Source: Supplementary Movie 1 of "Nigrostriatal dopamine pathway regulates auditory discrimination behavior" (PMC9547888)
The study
The authors train water-restricted mice to poke a centre port, hear a 500 ms mixture of low and high tones, and choose a left or right port for water. They image and manipulate dopamine inputs to the auditory striatum, the tail of the dorsal striatum, to ask what they do in this task.

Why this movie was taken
It is the example of the dopamine sensor recording. Well-trained wild-type mice received AAV carrying the fluorescent sensor DA2m (brighter when extracellular dopamine rises) in the left auditory striatum, with a GRIN lens implanted above it, and were imaged with a head-mounted microendoscope while moving freely. The sensor is on membranes throughout the tissue, so the whole field is measured rather than single cells. One greyscale panel; recordings were made at 20 Hz. No clock, scale bar or event marker is seen in the first and last frames; playback speed, grey-scale processing and which task events the clip covers are not stated.

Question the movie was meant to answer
Does the sensor signal across the imaging field change over time, and if so when, where and how?

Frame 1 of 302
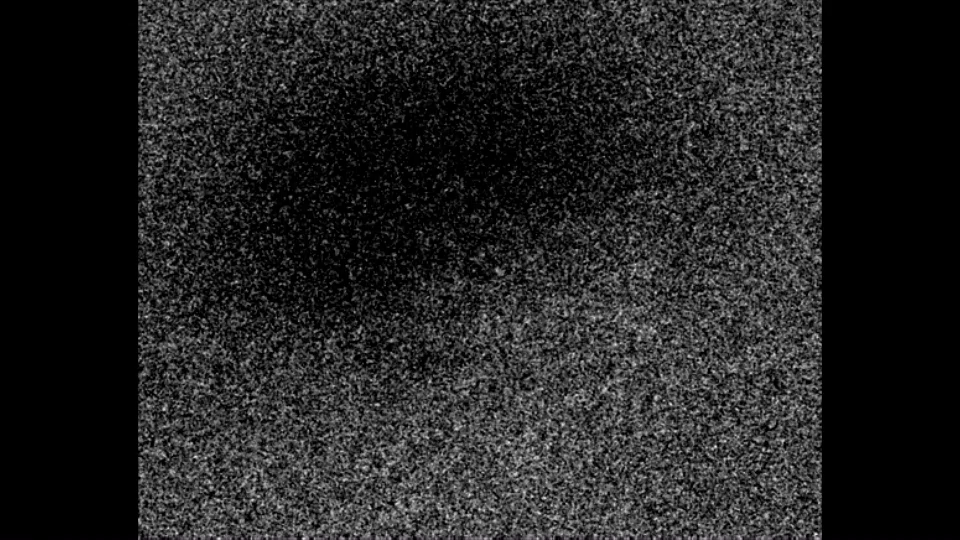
Dopamine axons in the auditory striatum set the extracellular dopamine bathing spiny projection neurons, which also receive sound-related input from auditory cortex and thalamus. Elsewhere, the axons feeding the striatal tail have been traced largely to the lateral substantia nigra [PMC9541146]. Their spikes release dopamine from many varicosities; it diffuses beyond the release sites until transporters recapture it, and acts through D1 and D2 receptors to tune projection neurons and the plasticity of their inputs. DA2m, built on a D2 receptor, reports this pool on infected membranes, half-rising in about 40 ms and half-decaying in about 1.3 s in cultured cells [PMC7672611], so brief release should appear as a fast rise with a slower fall. The experiment asks whether release is timed to moments of the task, and whether it is shared across the tissue or local.

At this moment the tissue shows no strong, field-wide dopamine signal: sensor fluorescence is low and grainy, with no resolvable cells or axons, as expected from membrane labelling throughout the neuropil. The signal is weakest in a broad patch reaching from the centre to one side, partly clipped to black, and higher around it. One frame cannot tell lower dopamine there from sparse sensor expression, a vessel or uneven lens collection. Because such a lens normally collects most light near its centre, a centre darker than its margins suggests a baseline-subtracted display, so this tissue probably sits below its reference level. Whether that is resting dopamine is unknown, as is the mouse's behaviour.

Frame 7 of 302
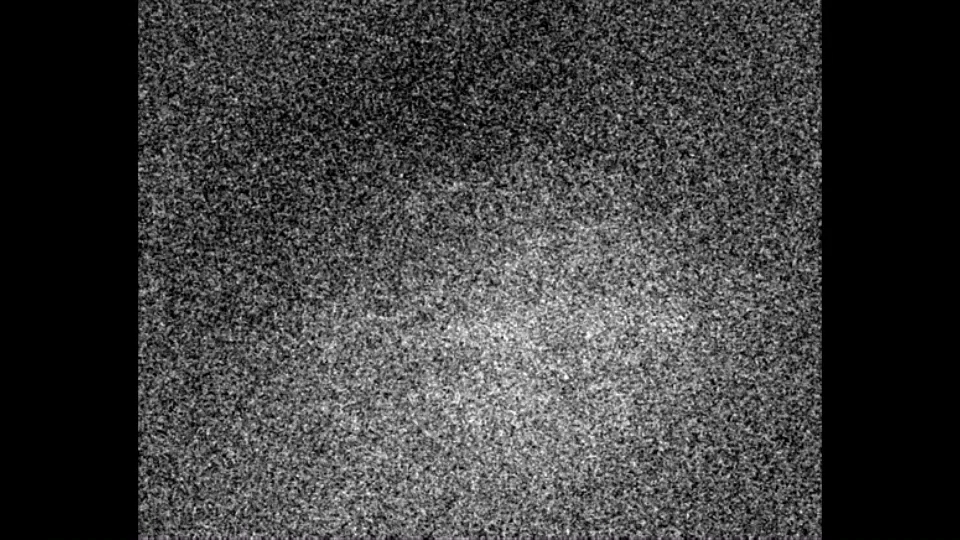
Dopamine axons in the auditory striatum have probably begun releasing transmitter faster than transporters can clear it. DA2m fluorescence climbs steadily through four fresh samples, about 0.2 s at 20 Hz, with the last step smaller and no fall yet. That pace suits a short train of axon firing reported by a fast sensor.

The rise is broad and graded, without spots or a clear travelling front, as expected when many varicosities release together and their dopamine overlaps, though out-of-focus light also blurs local differences. The signal is strongest in the middle of the field and to the side opposite the dim patch; the outer margins rise too, but much less, perhaps because the lens collects little sensor light there.

The formerly dim patch gains almost as much as the brighter side, so a vessel or missing sensor cannot explain its darkness; that tissue probably started below the display's reference level. Blood flow remains possible as a contributor, and the triggering task event is unknown.

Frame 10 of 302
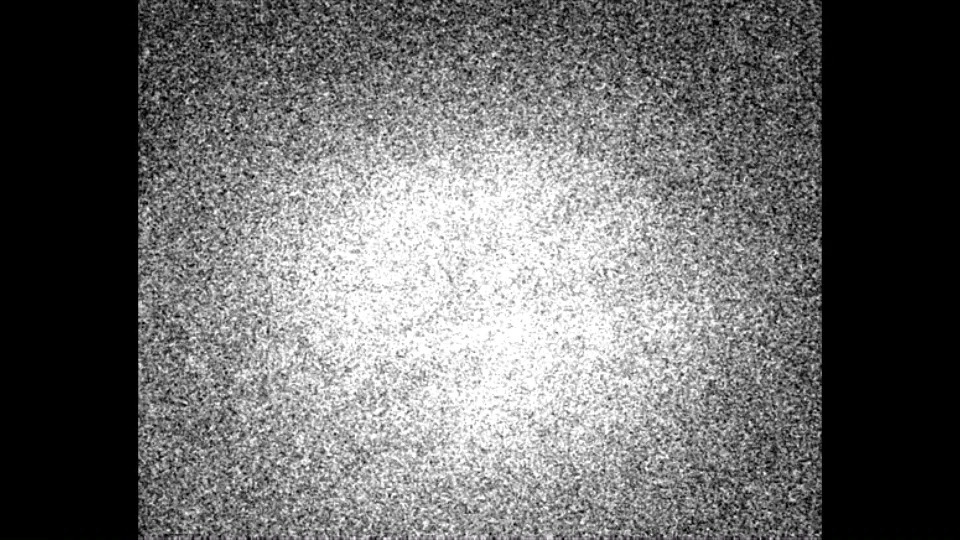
Dopamine axons across the imaged striatal tail are now probably releasing together, as DA2m fluorescence surges through the middle of the field and has not yet begun to fall. The signal holds over one repeated sample, then brightens in two large, nearly equal steps within about 0.1 s at 20 Hz, roughly doubling the central brightness on the display.

The biggest gain comes in tissue that had lagged on one side of the centre, so the whole central neuropil now shares the signal. That could reflect slightly later release there or a lower starting level; no moving front is visible. The margins brighten further too, favouring widespread release, with the fall-off probably set partly by the lens. Roughly a third of the central tissue saturates the display, hiding its true height and local differences. Blood flow usually changes more slowly than this, and fine fixed markings in the tissue stay in place, so sideways movement does not produce the surge; a focus change is not excluded.

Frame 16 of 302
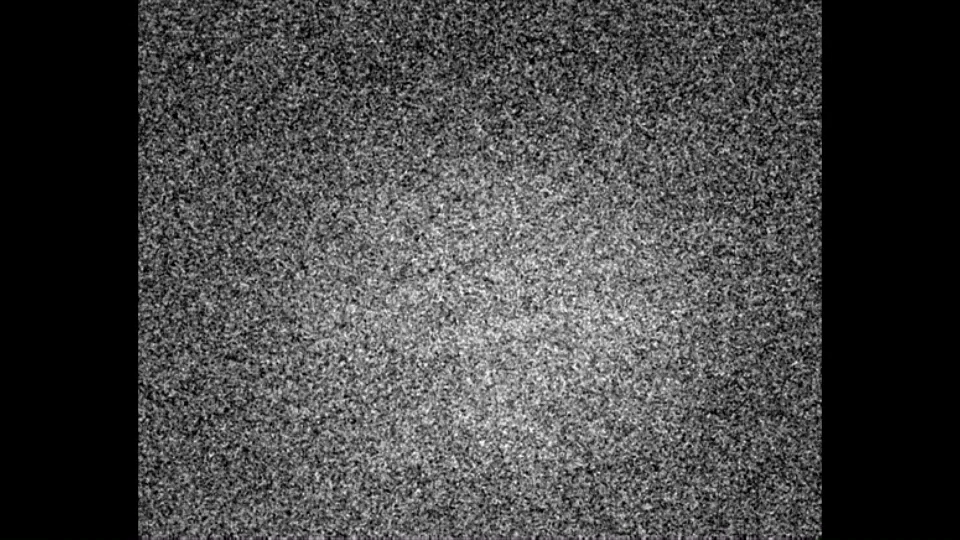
The dopamine signal across the striatal tail now falls steeply, as expected if axon firing has stopped or slowed and transporters and diffusion are clearing the pool. DA2m fluorescence holds near its peak at first, then drops in three steps, leaving a moderate glow at about 40% of its height above the margins' usual level. The decline is broad, with no retreating front. One side of the centre loses most, so the residual leans toward the other side; this could mean local differences in clearance, or uneven sensor level and lens collection.

The grain repeats in one of every three frames, consistent with 20 Hz data played at 30 frames per second. In real time, the signal halves in about 0.2 s, far faster than DA2m is expected to release dopamine (half-time about 1.3 s). Fine fixed markings in the tissue stay in place through the fall, so a sideways head movement does not account for it. Faster playback, dropped samples, a focus change or display processing could reconcile the speed.

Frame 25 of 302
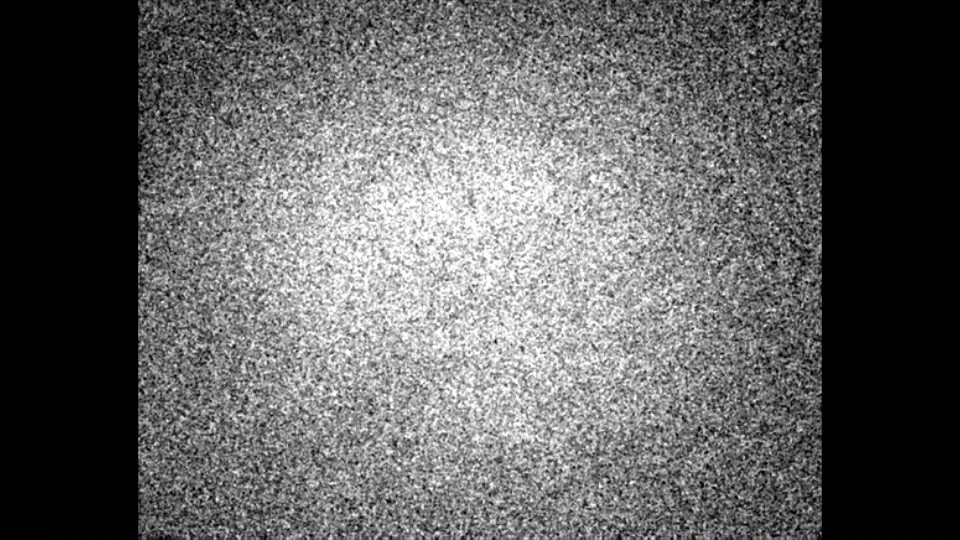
Dopamine in the striatal tail probably falls to a low point and then rises in a second broad surge, suggesting that the axons fire in repeated bursts rather than one isolated pulse. DA2m fluorescence keeps dropping until the central glow is nearly gone, stays low briefly, then climbs within about four movie frames to a height somewhat below the first surge, saturating only the brightest tissue.

The tissue that dimmed most now brightens most, so the strongest signal has switched sides. That region may have the densest release or simply the most sensor in focus. The opposite side and margins brighten too, and fine fixed markings do not shift, which argues against a sideways movement of the field, though a focus change could still brighten everything.

The two surges lie about 15 movie frames apart, roughly half a second if played in real time. DA2m should not switch off that completely so quickly, which makes a sped-up clip more likely. No behaviour is shown to link either surge to a task event.

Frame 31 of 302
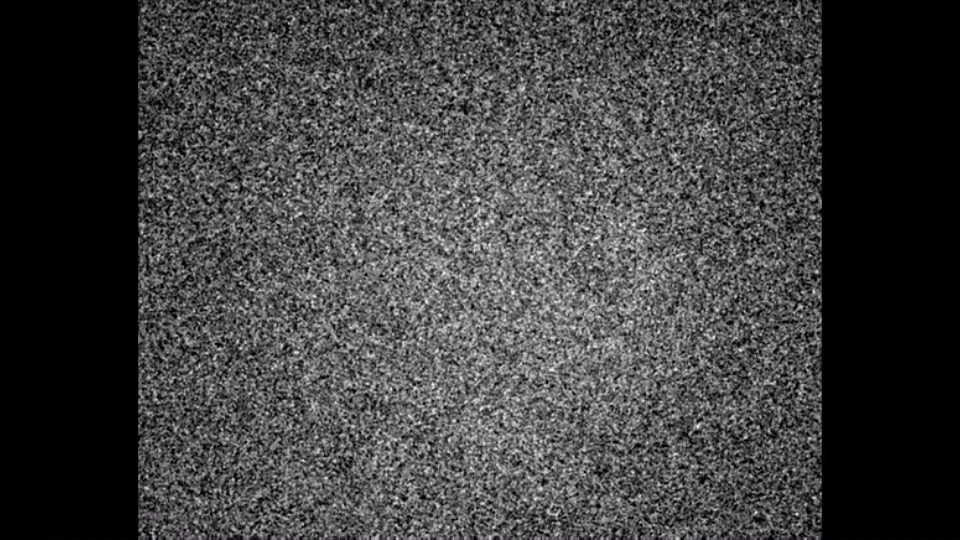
The extracellular dopamine pool in the striatal tail probably drains again after the second surge, as axon firing wanes and transporters and diffusion remove transmitter faster than release replaces it. DA2m fluorescence falls at each of four fresh samples, with no rebound, to about a third of its height above the margins' usual level, so a moderate central glow remains.

The whole field dims together without a retreating front. The tissue that rose most also loses most, which nearly evens out the two sides of the centre. This suggests that the apparent switch of sides was one region swinging more in both directions, perhaps because it has denser release, more sensor or better focus, rather than release moving between sites.

Four samples span about 0.2 s at 20 Hz, still too fast for DA2m's known off-rate. Fine fixed markings stay in place, so sideways movement does not explain the fall; a sped-up clip or a focus change remains possible.

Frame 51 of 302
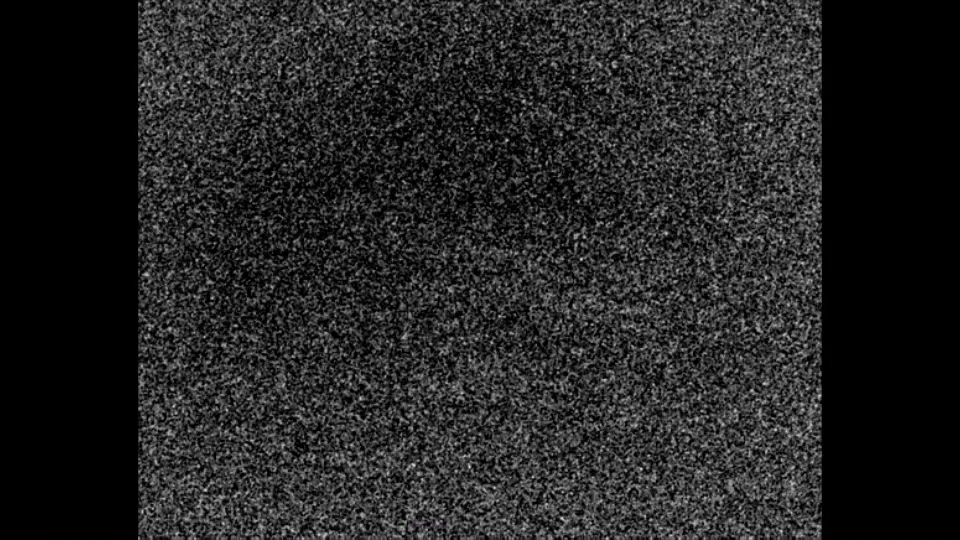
Extracellular dopamine in the striatal tail probably keeps draining after the second surge, so the glow in the last note was not its floor. DA2m fluorescence lingers over the central neuropil, weakens gradually, then drops more quickly until the centre is dimmer than the margins. No third surge appears.

The deepest loss is on the side of the centre that had swung most. This again suggests one region with a larger response, through denser release, more sensor or better focus. The pattern resembles the dim patch at the start, so the tissue may be returning to its pre-surge state. A pause in tonic axon firing could instead take dopamine below its usual level; without a known zero, the two cannot be separated.

The whole decline spans about 0.7 s in real time, easier to reconcile with DA2m's off-rate than the earlier collapses, and fine fixed markings show no sideways shift of the tissue.

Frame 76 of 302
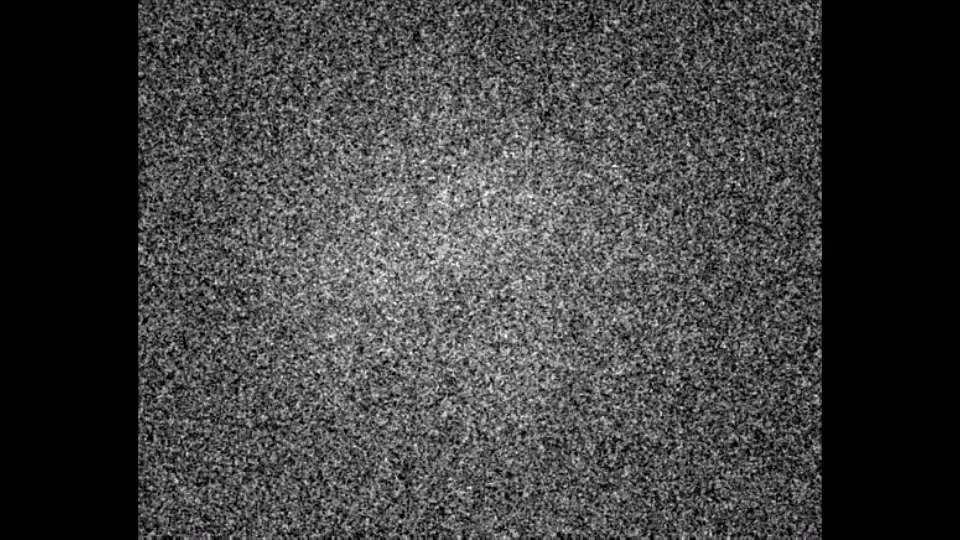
Dopamine axons in the striatal tail probably stay near low output, recover slightly, then release a third broad pulse. DA2m fluorescence over the central neuropil first stays below the margins with only small fluctuations, then creeps up over about 0.3 s in real time until centre and margins nearly match. It then climbs through three fresh samples, roughly 0.13 s, which fits the sensor's fast onset. Whether it has peaked is unknown.

When centre and margins match, the whole field is almost uniform. A lens that collects most light centrally would not look flat if raw fluorescence were shown, so the display is probably baseline-subtracted, with dark tissue below its reference and bright tissue above it. The slow recovery could reflect a little resumed release; the low before it may be rest or a pause in firing.

The same central tissue that was darkest now brightens most, and the margins rise less, again pointing to one strongly responding or best-collected region. This surge comes about 50 frames after the second, against 15 between the first two, so the surges are not a regular rhythm. Fine fixed markings stay in place, making a sideways head movement unlikely as the cause.

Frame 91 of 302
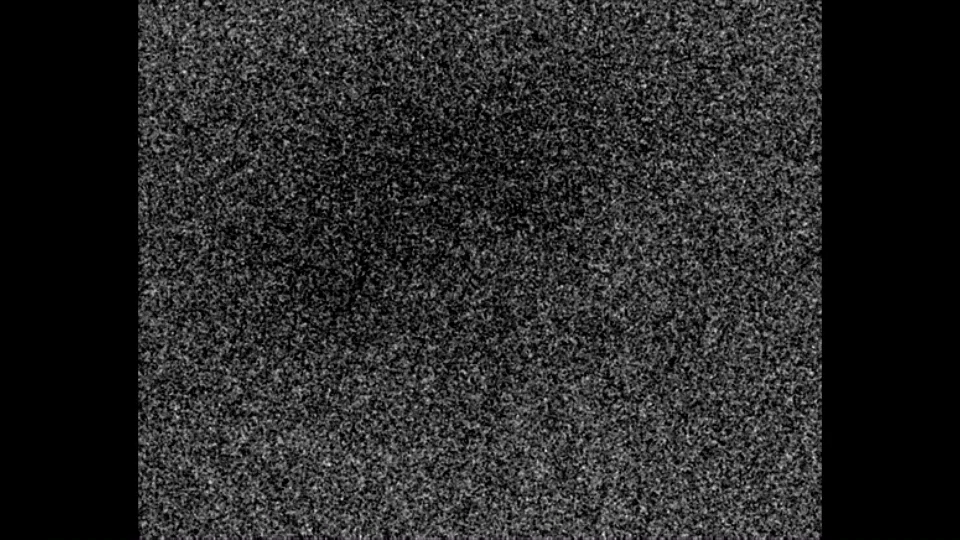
The third pulse probably peaks within about 0.1 s of the last note, then dopamine is cleared as axon firing subsides and uptake and diffusion outpace release. DA2m fluorescence brightens across the whole central neuropil, then falls over roughly 0.4 s if played in real time, until the centre is again darker than the margins.

The decline is uneven: the side of the centre that was brightest early in the rise ends darkest, while a weakening glow lasts longer toward the opposite side. Release could end slightly earlier on the first side, and dopamine waves have been reported elsewhere in dorsal striatum [PMC10611775], but a larger swing in one region would also leave this pattern. Fine fixed markings stay in place, so a sideways tissue shift is not the reason.

A pause in axon firing could deepen the final darkness, yet the signal halves in about 0.2 s, well ahead of DA2m's off-rate, so faster playback or display processing may contribute.

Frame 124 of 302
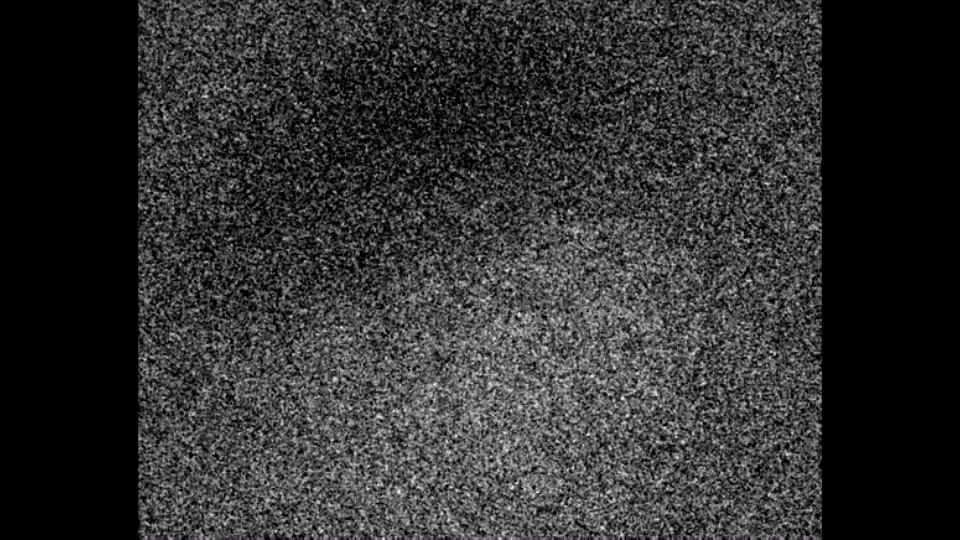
Dopamine in the striatal tail probably drains to a low plateau, drops further, then recovers first on one side as the axons begin a fourth release. DA2m fluorescence over the central neuropil falls for about 0.2 s in real time, stays low for about 0.4 s, then sinks to a deeper floor, far below the margins. Near the end of the plateau, tissue toward the side of the last glow brightens weakly and fades again, while the darkest side does not, which suggests a small local release.

Fluorescence then climbs within about five movie frames (under 0.2 s) and briefly levels off at a shoulder. The side of the last glow rises above the margins, while the deepest-dimmed tissue recovers only partly. Release may start or be stronger on the brighter side, or that tissue simply began higher; clipping at black, which covers most of the other side at the floor, hides part of its gain.

Fine fixed markings stay in place during the rise, so a tissue shift does not create the contrast between the sides. A pause in tonic firing could contribute to the floor, but the baseline is still unknown.

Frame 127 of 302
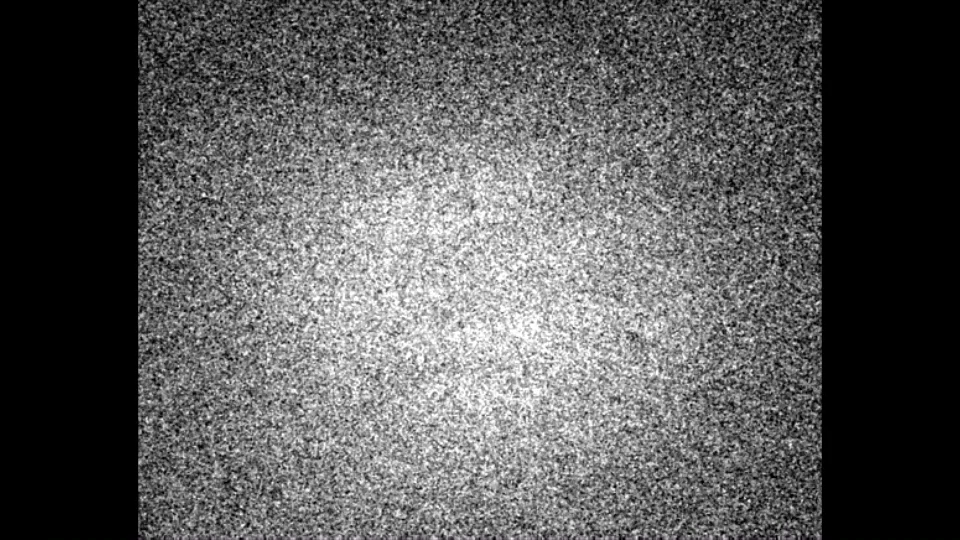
Dopamine axons in the striatal tail are probably still driving the fourth release, so the shoulder in the last note was not its peak. DA2m fluorescence is unchanged across a repeated sample, then climbs in two fresh, nearly equal steps within about 0.1 s at 20 Hz. Release must be outrunning uptake and diffusion; a renewed or stronger burst of firing would fit, smoothed by the lag of sensor binding.

Both sides of the centre gain together in the first step. In the second, the deeply dimmed tissue gains about twice as much as the other side and joins it in one bright central pool. The side-to-side contrast was therefore mostly an early stage of a shared rise, not release confined to one side. The later catch-up could reflect slightly staggered release, or denser release or more sensor in that tissue; the margins rise least. Fine fixed markings do not shift, so sideways movement is not the cause, though a focus change remains possible.

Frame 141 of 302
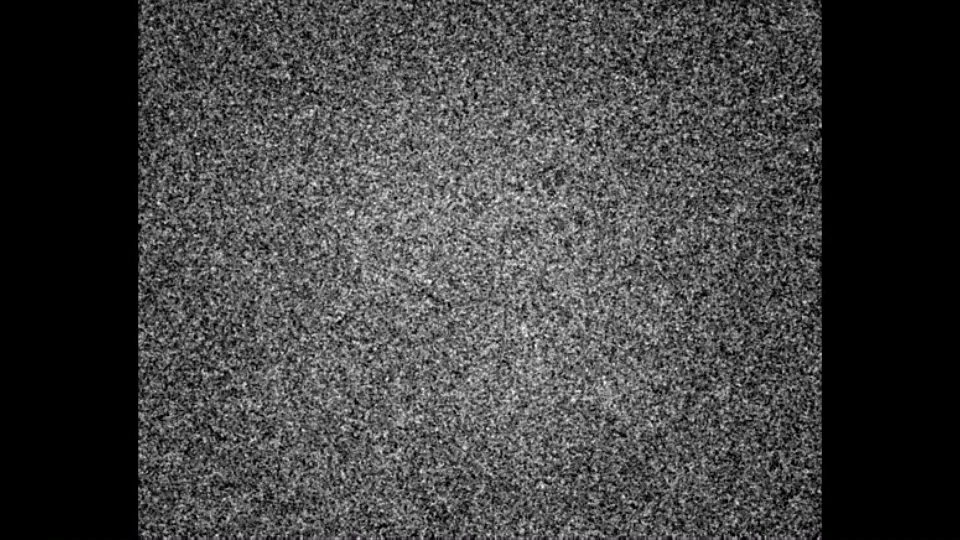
The fourth dopamine release probably crests about 0.15 s after the last note (in real time) and holds through a second, slightly lower crest about 0.1 s later, then axon firing wanes and uptake and diffusion clear the pool. DA2m fluorescence plateaus, makes a further gain, dips and recovers, then falls to a moderate central glow roughly 0.3 s after the first crest.

The late gain is largest in the tissue that had been most deeply dimmed, which now carries the brightest signal, while the opposite side slips slightly. Release may therefore last longer or peak later in that tissue. Fine fixed markings stay in place, so a sideways shift does not explain the change. The later decline is shared across the centre and margins, without a retreating front.

The plateau is not a display ceiling, because little of the centre saturates; continued firing that briefly balances clearance would fit better. The later drop is still too fast for DA2m's off-rate in real time, so sped-up playback may contribute. The centre has not fallen below the margins, so clearance may be incomplete.

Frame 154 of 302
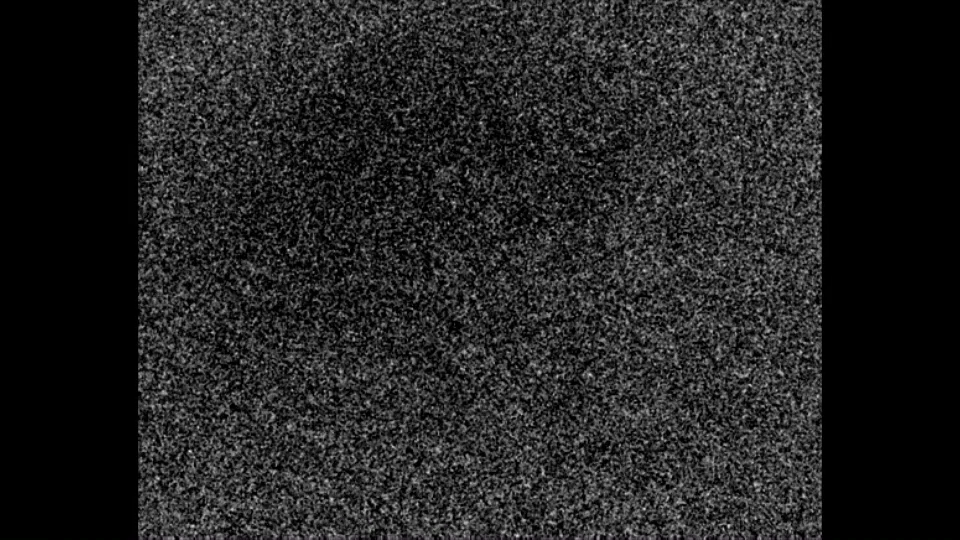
Dopamine release in the striatal tail probably continues at a low level after the fourth pulse, holding off clearance, and then stops. DA2m fluorescence stays moderately raised over the central neuropil for about nine movie frames (0.3 s in real time), with a small late bump, instead of fading smoothly. A small second burst could sustain it, though the gain is modest. The signal then collapses within about four frames, leaving the centre darker than the margins, so the moderate glow in the last note was a pause in the decline, not its end.

The tissue that gained most late in the pulse now goes darkest, again marking it as the region of largest swings. The margins fall as well, but by much less, as expected if the same change is collected more weakly there. The collapse is therefore shared across the field.

A drop of about 0.13 s is far faster than DA2m's off-rate, which strengthens the case for sped-up playback or display processing; a focus change is not excluded. A pause in axon firing could deepen the low, but could not alone make it so abrupt.

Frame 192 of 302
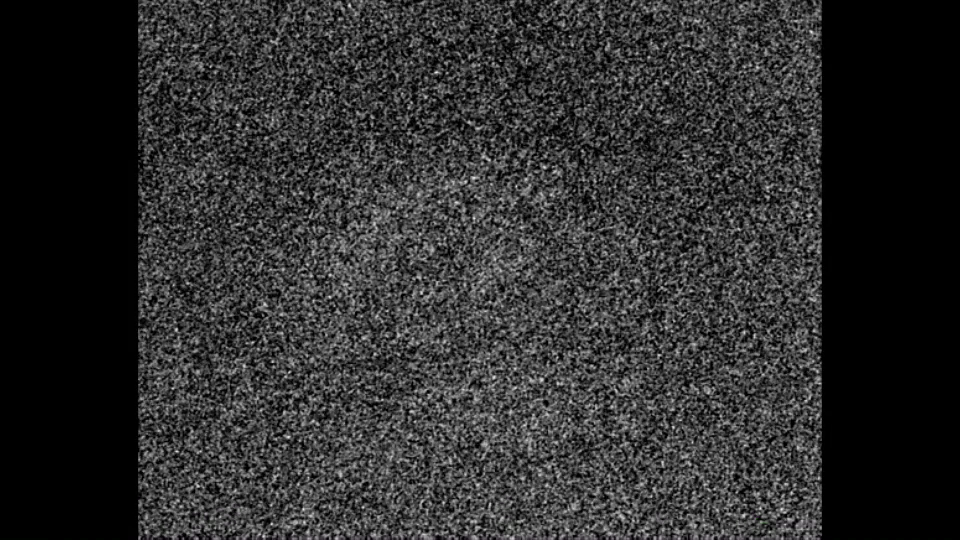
Dopamine axons in the striatal tail probably stay at low, fluctuating output for most of this interval, then begin a fifth, so far modest, pulse. DA2m fluorescence over the central neuropil first sinks further, so the last note's low was not its floor. It then recovers twice toward the level of the margins, once briefly and once for about 0.3 s in real time, with a deep dip after each, before rising within about five movie frames to a soft central glow, well short of the earlier surges.

The partial recoveries could reflect small releases that stop again. The first is stronger on the side of the centre that is usually darkest, the reverse of the early fourth release, which favours some local variation over one side always leading. The dips take roughly 0.2 s, again outrunning DA2m's off-rate, and their differing depth weakens the earlier idea of one stable resting state.

The final gain is largest in the formerly dark central tissue, and the margins brighten less. It is therefore broad like the earlier surges, and fine fixed markings show no shift of the tissue.

